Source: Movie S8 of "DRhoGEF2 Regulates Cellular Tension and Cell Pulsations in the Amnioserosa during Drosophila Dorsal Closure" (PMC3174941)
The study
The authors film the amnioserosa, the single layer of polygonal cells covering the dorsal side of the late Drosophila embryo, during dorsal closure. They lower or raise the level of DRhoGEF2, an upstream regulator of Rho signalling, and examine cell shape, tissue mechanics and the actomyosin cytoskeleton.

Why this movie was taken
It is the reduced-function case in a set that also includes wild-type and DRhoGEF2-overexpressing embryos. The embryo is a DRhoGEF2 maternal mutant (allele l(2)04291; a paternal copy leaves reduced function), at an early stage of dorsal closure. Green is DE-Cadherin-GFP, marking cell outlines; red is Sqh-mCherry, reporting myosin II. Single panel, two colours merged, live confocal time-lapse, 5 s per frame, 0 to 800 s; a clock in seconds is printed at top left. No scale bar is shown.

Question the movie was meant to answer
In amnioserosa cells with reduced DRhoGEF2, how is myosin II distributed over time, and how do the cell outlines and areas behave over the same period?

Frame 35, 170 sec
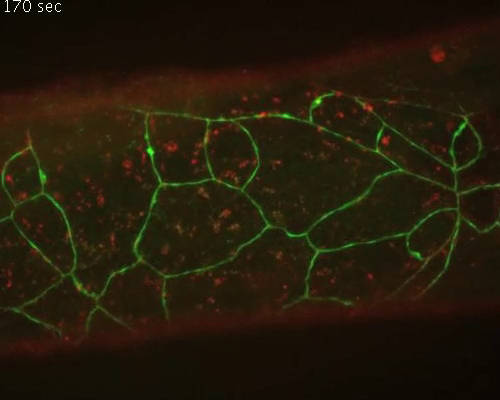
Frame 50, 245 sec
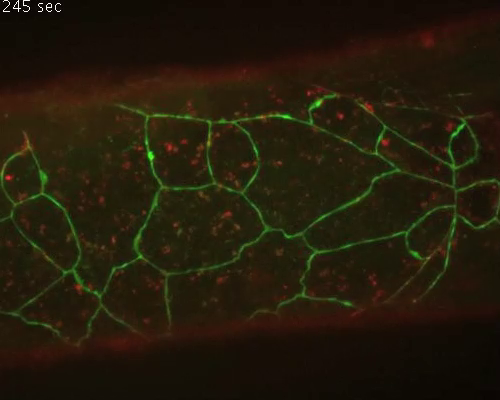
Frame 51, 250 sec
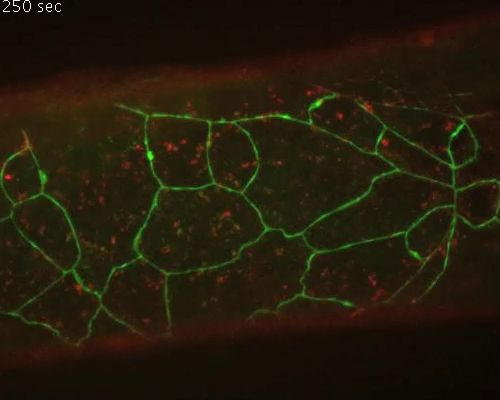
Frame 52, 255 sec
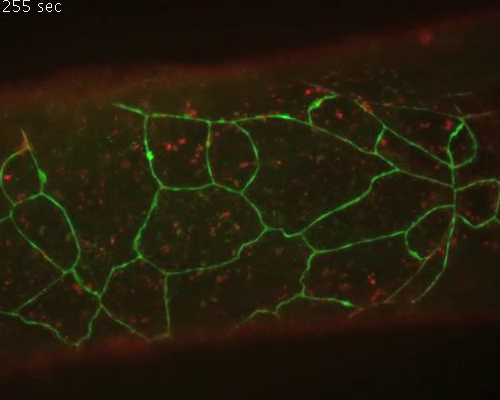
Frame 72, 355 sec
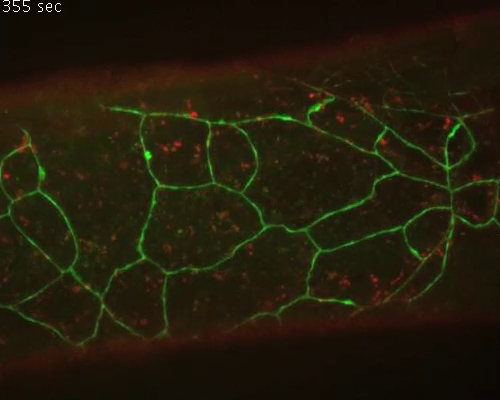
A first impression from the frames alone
One broad medial Sqh focus in the mutant, with surrounding belts that kink and later straighten. Frames: a diffuse, star-shaped Sqh patch, much broader than any punctum, builds at about 150-240 s. The nearby DE-Cadherin belts kink and crumple, then smooth out by 355 s after the patch is lost. Inference: a complete local contraction pulse may survive reduced DRhoGEF2, supported by residual or parallel Rho activation, so what falls is the frequency of pulses more than the ability to make one. The belts buckle rather than the cell shrinking much (about 5% narrowing in the notes), which suggests surplus belt length absorbs the pull. Caveat: the final loss of the patch overlaps a focal shift.

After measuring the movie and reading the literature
Myosin pulse seen despite reduced DRhoGEF2
In one fly embryo with reduced DRhoGEF2, a movie captioned as lacking myosin gatherings shows one large cell forming a brief central myosin patch while its visible part shrinks by about a fifth and recovers, although the shrinkage starts before the patch and its cause is untested.

Said first: the tests that would show cause (z-stack, cutting the focus, a Rho sensor, more mutant embryos) cannot be run on this movie, and the timing test came out partly against the first reader.

Amnioserosa cells normally pulse: myosin II gathers mid-apically, the cell shrinks, the patch dissolves and the cell relaxes. The source paper says reduced DRhoGEF2 removes this gathering and captions Movie S8 'Note the absence of Myosin II coalescence'.

A patch is nevertheless there in one fully visible cell. A broad red-only cloud rises to 19.5 grey levels above its surroundings at 225 s and lasts about 50 s at half height, close to the 55-75 s of nine of nine wild-type foci. The visible part of the cell loses 22% of its area and regains most by 475 s, more than the 5% first noted, so slack belts do not replace shrinkage. Neighbouring borders kink; the short two recover by about 400-420 s, the long one by about 600 s. A second focus at the image edge brings the count to two events in one embryo.

Several measurements speak against a simple local pull. Area falls from 80-100 s and one border is half kinked at 145 s, before the patch is half risen at 190 s; contraction rate and patch are uncorrelated at zero lag (0.10). Three of eight borders elsewhere kink in step with the patch, one of them earlier, and the central cell shrinks about 10% with no detected focus. Wild type softens the timing point only: in ten of ten foci the fastest inward motion also precedes the peak, by 10-100 s, against about 80 s here. Neighbours may therefore contribute.

Border rates in both mutant events (6.2, 5.2 %/min) are below all ten wild-type foci, though cell size differs. So 'frequency falls, ability does not' is not shown; no usable frequency was obtained. The patch's rapid loss overlaps a focus change.

The best account is a residual medial pulse in a hypomorphic embryo, about 75%. Seen: the focus, the shrinkage, the recovery. Untested: apical position, causation, and whether leftover DRhoGEF2 or a parallel activator drives it.

The paper partly anticipates this: one of three mutant traces in Fig 3B' oscillates, while Fig 5B shows only a quiet cell. Pulses and their link to ruffled junctions are known in wild type. What is left is a small correction: coalescence in S8 is not wholly absent.

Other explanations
(1) Passive or neighbour-driven shrinkage with myosin gathering secondarily (about 20%). For: area loss and kinking lead the patch; P-V1, which does not touch the cell, kinks earliest (25%/50% at 95/130 s); the central cell shrinks without a focus. Against: wild-type foci show the same order; a 22% area loss alone would not raise local signal by about 20 grey levels on about 37 (inference).
(2) Sub-apical object, haemocyte, yolk or out-of-focus material (about 4%). For: soft outline, no z-stack, disappearance overlaps a focal shift; a round drifting red body at (438,56) may be such an object. Against: in place, star-shaped, wild-type-like lifetime, in step with border motion.
(3) Focus or codec artefact (about 1%). Smooth 60-s rise with registration about 0 through frame 48; only the rapid loss is confounded.
(4) Reader's 'frequency falls more than ability': untested. My detector gave 326 (S8) and 333 (S7) low peaks, so no usable frequency; strong foci look much rarer in S8 by eye. Against it, border rates in both mutant events (6.2, 5.2 %/min) lie below all 10 wild-type foci (7.3-20.2), so capacity may fall too; cell size and display differ, so this comparison is weak.
(5) Reader's 'surplus belt absorbs the pull': not supported; kinking goes with 22% shrinkage of the visible area.

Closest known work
Nearest: PMC3174941 (opened, source): same tissue and allele, variable residual area oscillations in mutants; differs in stating that coalescence is absent. Left as new: only the sighting of a myosin focus in that mutant (2 events, 1 embryo). PMC4656187 (opened, passages): wild-type amnioserosa medial myosin pulses, peaks generally before area troughs; same pulse type, no DRhoGEF2 loss. PMC6291457 (opened, passages): links ruffled junctions with medial foci and straight junctions with their loss under stretch; no DRhoGEF2 mutant seen in the passages. PMC3997421 (opened, passages): DiaCA amnioserosa keeps transient foci without distinct area fluctuation; different perturbation. PMC7043108 (opened, review): cites separate medial (RhoGEF2) and junctional (Dp114RhoGEF) control in the ectoderm; primary paper not opened. PMC4445457 opened for RhoGEF2/Rho1: no match. My searches found no paper showing residual amnioserosa foci in DRhoGEF2 mutants, within openly licensed papers only.

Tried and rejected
Bleed-through: green excess within about 2 while red gains about 20. Drift: registration about 0 to frame 48. Focus jump as cause of the whole event: explains at most the speed of loss. Codec refresh: the rise spans frames 34-46, between refreshes. Whole-cell mean red: nearly flat, 40.3 to 41.6, a measurement that alone would not show the pulse; a Fig 5-style average could miss it (inference). Automated focus counts: 326 versus 333 low peaks, no frequency claimed. Tortuosity lag correlation as proof of a local cause: rejected, since 3 of 8 borders elsewhere also reach 0.6 or more, and B-C is too short (about 23 px) to trust. The second focus: area not measured, early part of its flow trace is missing and its window is cut by the image edge.

